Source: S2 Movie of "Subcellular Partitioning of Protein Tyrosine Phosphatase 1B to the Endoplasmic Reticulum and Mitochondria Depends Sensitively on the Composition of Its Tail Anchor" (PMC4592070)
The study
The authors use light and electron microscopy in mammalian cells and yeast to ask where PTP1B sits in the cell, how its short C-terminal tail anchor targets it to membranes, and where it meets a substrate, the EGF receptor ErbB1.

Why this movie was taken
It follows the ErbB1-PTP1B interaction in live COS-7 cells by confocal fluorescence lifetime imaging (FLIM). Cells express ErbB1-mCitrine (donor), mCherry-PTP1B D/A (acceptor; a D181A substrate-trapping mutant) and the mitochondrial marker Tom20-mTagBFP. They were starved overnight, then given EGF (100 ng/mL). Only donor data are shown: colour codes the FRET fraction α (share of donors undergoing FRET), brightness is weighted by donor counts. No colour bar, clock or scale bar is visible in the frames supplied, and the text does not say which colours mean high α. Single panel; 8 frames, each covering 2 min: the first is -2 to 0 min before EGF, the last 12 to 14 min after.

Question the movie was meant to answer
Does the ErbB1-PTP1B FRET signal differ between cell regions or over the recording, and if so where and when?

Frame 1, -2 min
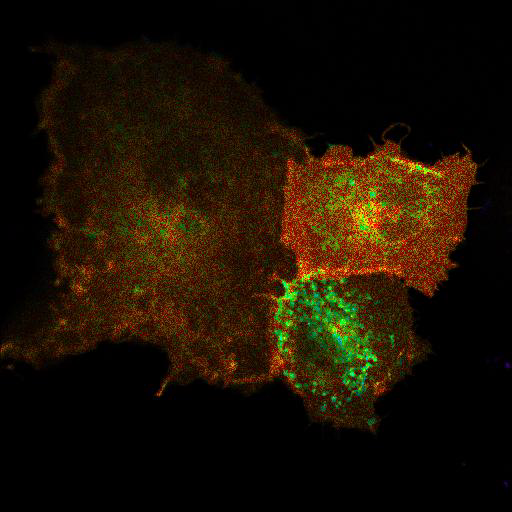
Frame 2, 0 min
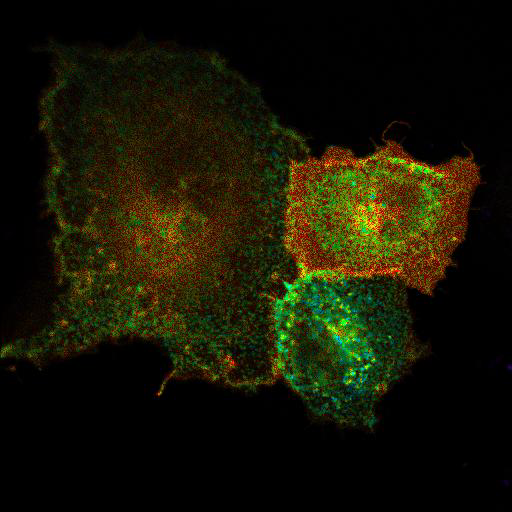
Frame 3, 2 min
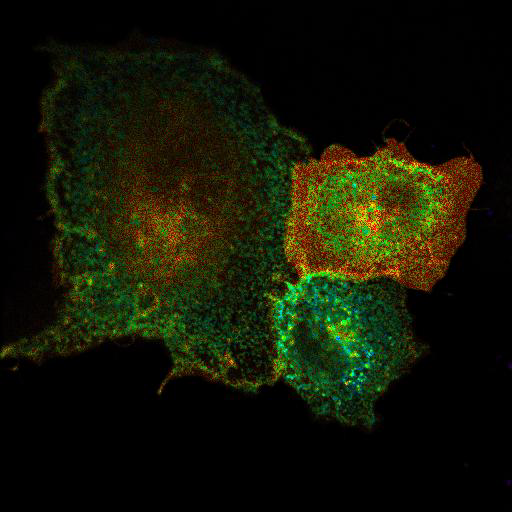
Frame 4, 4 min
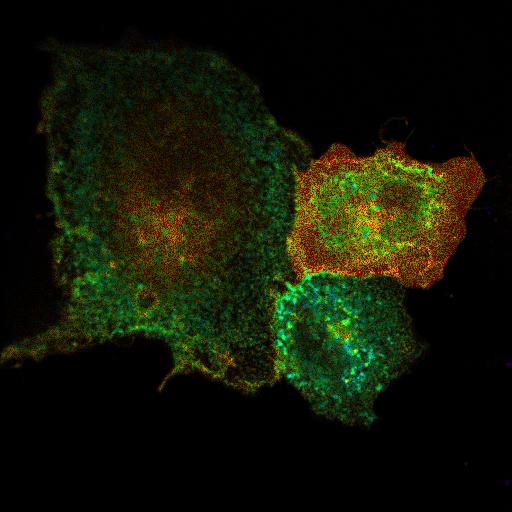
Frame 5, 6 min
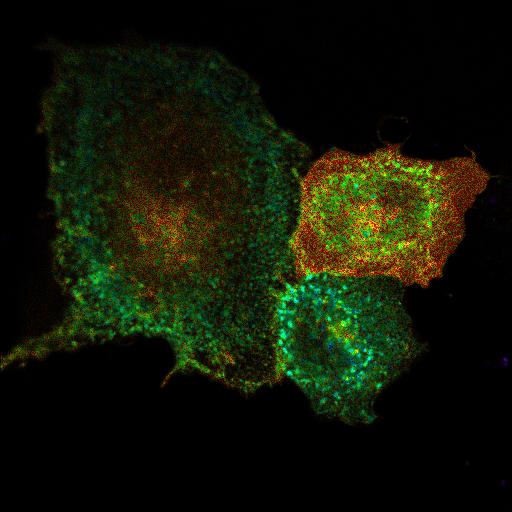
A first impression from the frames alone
Trapping is uneven along one cell contact and strongest near the three-cell meeting point. Seen: before EGF the contact line is already more shifted at the end next to the largest cell than along the rest. That end shifts further by 0 to 2 min, while the other end keeps the presumed low alpha. The line then fades, but strongly shifted spots remain near the vertex at 10 to 12 min. Known: ER-anchored PTP1B has been reported to reach surface substrates at cell-cell contacts. Inference: ER may approach the membrane preferentially at this vertex, or the two cells contribute different membrane along the line.

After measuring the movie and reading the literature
Uneven receptor-phosphatase signal along one cell border
The receptor-phosphatase binding signal is stronger at one end of the border between two cells; before EGF, blending of the two cells' unequal signals accounts for nearly all of this, but after EGF it does not fully, and the cause cannot be settled from this one group of three cells.

Not testable here: whether the pattern recurs, and its cause. There is one contact line, one vertex and one recording, with no ER or membrane channel, and all three cells carry donor.

Seen: the border between the smallest cell and its upper neighbour is uneven. Using the paper's colour scale, FRET fraction falls from 0.22 at the three-cell end to 0.08 at the far end before EGF, and from 0.33 to 0.13 at 2-4 min; the first bin is highest in 8 of 8 frames. The line then fades. Late spots near the vertex are no stronger than spots elsewhere in the smallest cell (0.64 vs 0.61; 0.62 vs 0.61).

The first reader offered two causes. The second, that the two cells contribute different membrane, is supported before EGF: the acceptor is strong in the smallest cell and weak in its neighbour, the smallest cell's interior has the same gradient (0.40 to 0.11), and a blurred step between the two cells comes within 0.03 of every frame 1 bin. The line is below the smallest cell's adjacent interior in 40 of 40 bins, and the upper cell's side does not rise toward the vertex.

Against blending alone: after EGF the step model overpredicts the three far bins in 7 of 7 frames under all nine settings. The near end then carries a distinct donor-bright line. A taller side wall there, or real PTP1B access to surface receptor, could explain it; neither was tested.

The first cause, preference for the vertex, is not shown but not excluded. For it, FRET falls with distance from the vertex along both contacts of the smallest cell in 8 of 8 frames, and on the smallest/largest contact it rises, not falls, with distance from the nucleus. The third/largest contact is higher in its vertex half than at its far end in frames 5-8. Against it, that contact is flat before EGF and does not peak at its last bin afterwards, and round the smallest cell's whole outline nucleus distance does better than vertex distance in 8 of 8 frames. Points along an outline are correlated, so these counts are weak.

S13 Fig shows the field without describing the border; the text links the movie to interaction after endocytosis. S3, S12 and S14-S16 add nothing on borders. The nearest paper, PMC3360045, already reports PTP1B D/A gathering at COS-7 contacts before and after EGF. What is left is a gradient within one contact. Low interest.

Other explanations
(a) PTP1B on the ER reaching surface ErbB1 unevenly along this contact, as a real added component: about 25%. For: a distinct donor-bright, high-alpha line in the left part only (frame 3 intensity 0.72, alpha 0.42), failure of pure blending after EGF, published recruitment to COS-7 contacts. Against: ridge never above the adjacent interior (40 of 40 bins); no ER or membrane channel. (b) A preference for the three-cell vertex itself: about 10%. For: alpha falls with vertex distance on both contacts of the smallest cell, 8 of 8 frames each, and on the third/largest contact the two bins nearest the vertex exceed the first bin in frames 5-8 (frame 6: 0.10, 0.21, 0.19, 0.25, 0.19). Against: that third contact is flat before EGF (0.08, 0.10, 0.08, 0.07, 0.10) and its last bin is not the peak in frames 2-8; the smallest/largest contact peaks in its second bin in 7 of 8 frames when fixed columns are used (frame 4 peaks in the third); the third cell's side does not rise; late vertex spots are ordinary. (c) Lifetime artefact, bleaching or noise as the whole cause: about 5%. Against: donor-only and tail-only controls show generally low alpha.

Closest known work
PMC3360045 (opened) is nearest: COS-7 cells with EGFR-GFP and PTP1B D/A; the trapping mutant gathers at cell-cell contacts before EGF and more after, PTP1B/EGFR ratio higher than at free edges (n=21 cells), ER polarised toward contacts. Same cell line, receptor and mutant; it uses intensity ratios, and no gradient within one contact or vertex effect appears in the passages read. PMC11236710 (opened): front-back gradients of ER-plasma membrane contacts give PTP1B uneven access to membrane substrates in migrating cells. PMC4716840 and PMC3372476: abstracts only. Left as new: only the within-contact gradient of ErbB1-PTP1B FRET, in one contact, cause untested. No report on PTP1B at three-cell points was found in the searches.

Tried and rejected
Blending of the two cells as the full account: nearly fits frame 1, rejected after EGF. Nucleus distance as a general rule: holds round the whole outline, fails on the smallest/largest contact. Distance to bright spots: inconsistent there (rho -0.62 to +0.42). Unmixing gave smallest-cell contributions 0.30, 0.18, then about zero or negative in frame 3, so only qualitative. First strip tracker jumped rows in frame 2, replaced by a median-filtered edge. Third cell's top high-FRET line (0.31-0.37 by a maximum-over-offsets reading, which biases upward) is only suggestive. S1 movie has no donor.

